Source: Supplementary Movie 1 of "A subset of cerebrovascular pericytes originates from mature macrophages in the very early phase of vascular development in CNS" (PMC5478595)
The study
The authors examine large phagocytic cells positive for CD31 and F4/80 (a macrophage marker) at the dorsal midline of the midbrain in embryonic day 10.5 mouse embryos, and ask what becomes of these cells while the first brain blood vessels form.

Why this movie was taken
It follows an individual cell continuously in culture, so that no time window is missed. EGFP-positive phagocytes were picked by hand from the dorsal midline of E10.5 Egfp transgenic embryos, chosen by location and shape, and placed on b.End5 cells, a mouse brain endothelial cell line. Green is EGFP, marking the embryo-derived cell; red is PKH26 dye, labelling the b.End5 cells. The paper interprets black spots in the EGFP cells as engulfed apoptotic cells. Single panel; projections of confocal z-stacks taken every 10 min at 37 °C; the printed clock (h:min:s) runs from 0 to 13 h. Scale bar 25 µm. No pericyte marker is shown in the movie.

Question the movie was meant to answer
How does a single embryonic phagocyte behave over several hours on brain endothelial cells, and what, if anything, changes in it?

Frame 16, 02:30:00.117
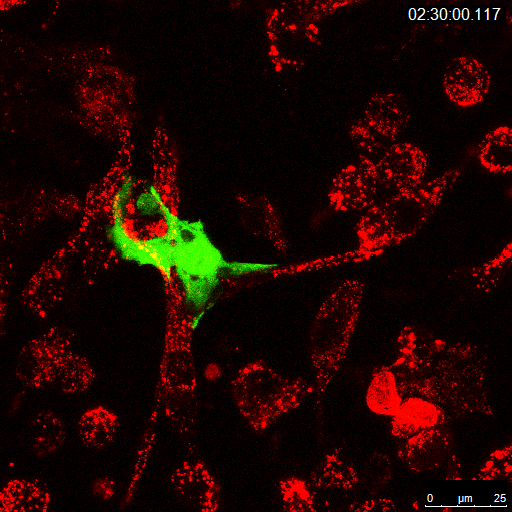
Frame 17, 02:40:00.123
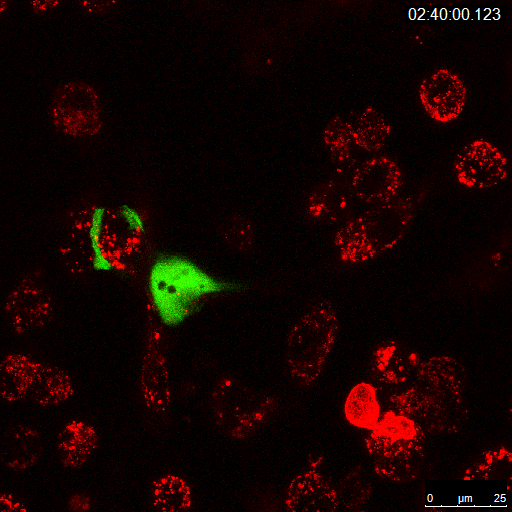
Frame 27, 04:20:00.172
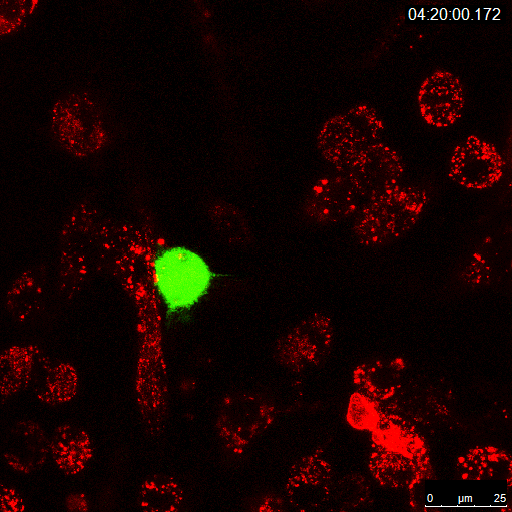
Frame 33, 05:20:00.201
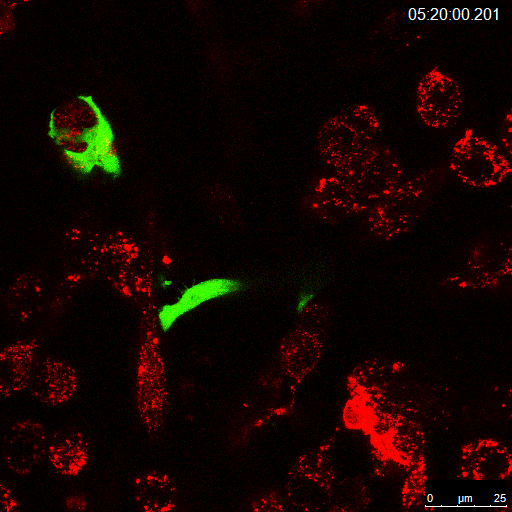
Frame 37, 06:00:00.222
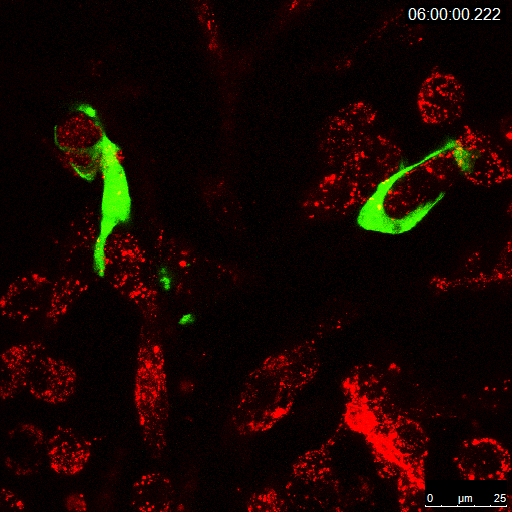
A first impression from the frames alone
A phagocyte carrying apparent cargo rounds up, very probably divides, and compartments reappear in only one daughter. Frames: EGFP-excluding compartments are present at 4:00 and veiled in the ball at 4:20. They are visible again in the respread cell at 4:40, and about 3 µm holes are seen in the daughter by the spindle cell at 5:10. The sister, clasping a rounded cell, shows no clear hole. Established: phagosomes are inherited at division, by chance or unequally. Inference: corpse load may be shared unequally, so one daughter becomes a 'clean' cell within an hour, a possible route to two different sister states. Cytokinesis falls between frames, and a projection can hide compartments.

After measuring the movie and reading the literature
Both daughter cells show a dark compartment
In the one division filmed, an embryonic scavenger cell with dark internal compartments gives two cells, and a frame the first reader was not shown has a clear compartment in the supposedly clean daughter, so the one-sided inheritance is not supported.

What cannot be tested comes first. There is one movie and one division, without a chromosome label, a corpse dye or the original z-planes. Neither the identity of the dark compartments nor a bias in their sharing can be established.

The first half of the finding holds. Before rounding, in 7 of 7 frames (3:00 to 4:00), the phagocyte contains one or two EGFP-poor holes about 2 µm across with closed bright rims. It rounds up, two apposed bodies with a notch appear at 4:30, and two EGFP bodies are apart at 4:50. Division is a strong inference, and the authors conclude the same in Fig. 3b. No image jump coincides.

Nothing can be said of the holes in the ball. None is detected at 4:10 to 4:30, while about two-thirds of pixels are saturated in the first two of these frames. A deep hole pasted into them is still recovered in 11, 16 and 15 of 16 trials, so display saturation alone does not hide one. Cytoplasm above and below probably does; that part is inferred.

The second half, one-sidedness, fails. In the 5:00 frame, which the first reader did not have, the sister clasping a rounded cell has a clear hole: core 24, rim about 216, closed all round, not red-filled. The mother's at 3:30 has core 30 and rim about 210. It passes the same detector, which makes no hits in 34 later EGFP cell-frames, and is visible in published panel 3b-v. So 2 of 2 daughters show a hole: the sister in 1 of 9 frames, the staying cell in 2 of 9, one of them shallow.

Some results go the other way. The sister's hole is gone at 5:10, although a pasted hole is recovered there 12 of 16 times. The staying cell has more candidates under looser rules. The sister's hole could therefore be newly made. But recovery over these nine frames is only 64 of 144 in the sister and 48 of 144 in the other, so absence from a frame is weak evidence in either cell. Uneven sharing remains possible and untested.

That load would set two sister states has no support: both daughters are NG2-positive (Fig. 3d,e). Supplementary Fig. 2c shows that picked phagocytes carry many corpses, which makes phagosomes plausible but does not identify these holes.

The general question is in print. PMC2535564 measured cargo sharing in dividing macrophage-like cells, including the 'clean daughter': beads follow chance, yeasts are biased by phagosome fusion. With two particles, chance alone sends both to one daughter half the time.

Verdict: a division the source already plots; the asymmetry is a sampling effect. Low score.

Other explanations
A. Unequal but not all-or-none sharing. For: more loose candidates in the staying cell; 2 of 9 against 1 of 9 strict frames. Against: one or two countable holes, no volumes; not separable from chance. About 25%, compatible with the best explanation.
B. All-or-none inheritance, with the sister's hole newly formed (macropinosome or gap between folds). For: 1 of 9 frames; gone 10 min later; the cell is spreading round a rounded cell. Against: matches the mother's holes in size and depth; such holes are absent in 34 later cell-frames. About 12%. Even so, all-or-none by chance is 50% for two holes and 25% for three.
C. Second EGFP cell from another depth, no division. For: no nuclear label; the view shifted and red mean fell from 30 to 20 at frame 17. Against: rounding, two apposed bodies, then separation; the authors conclude division. About 7%.
D. Holes are not corpses. For: no corpse marker in the movie. Against: isolated phagocytes in Supplementary Fig. 2c hold many bodies labelled 'p' apart from the nucleus 'n'. Identity of each hole remains unproven.

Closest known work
PMC2535564 (opened in passages) is nearest: time-lapse of dividing J774.16 macrophage-like cells with Cryptococcus or 3.2 µm beads. It defines the all-or-none 'clean daughter' outcome; bead sharing fits chance (all-or-none 10% observed, 6% expected), yeast sharing is biased by phagosome fusion. Same: cargo sharing at phagocyte division. Different: microbes or beads in a cell line, many divisions. What would be left as new, corpses in embryonic midline phagocytes, is not shown by this one division.
PMC5478595 (source, opened): division and spots, not their sharing.
PMC8836802 (not opened, abstract opening): lysosomes inherited asymmetrically in human neural stem cells; different cell and organelle.
PMC7612538 (not opened, abstract opening): heterogeneous engulfment by Drosophila embryonic macrophages; not about division in the part shown.

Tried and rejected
Loose hole detector: also picks up gaps under processes, so a closed-rim rule was added; its 0.65 setting finds nothing even in the mother. Image shift is at most 1.6 px per axis over frames 24-34, the only jump being 16 to 17, so no splice or jump explains the event. My first account, that saturation hides the holes in the ball, was weakened by the spike-in test and narrowed. The first spike-in script returned nothing and was rerun on crops. The spike-in dims displayed values and does not model cytoplasm above and below a hole, so it tests detection only. Literature: eight searches gave one close paper on cargo sharing.

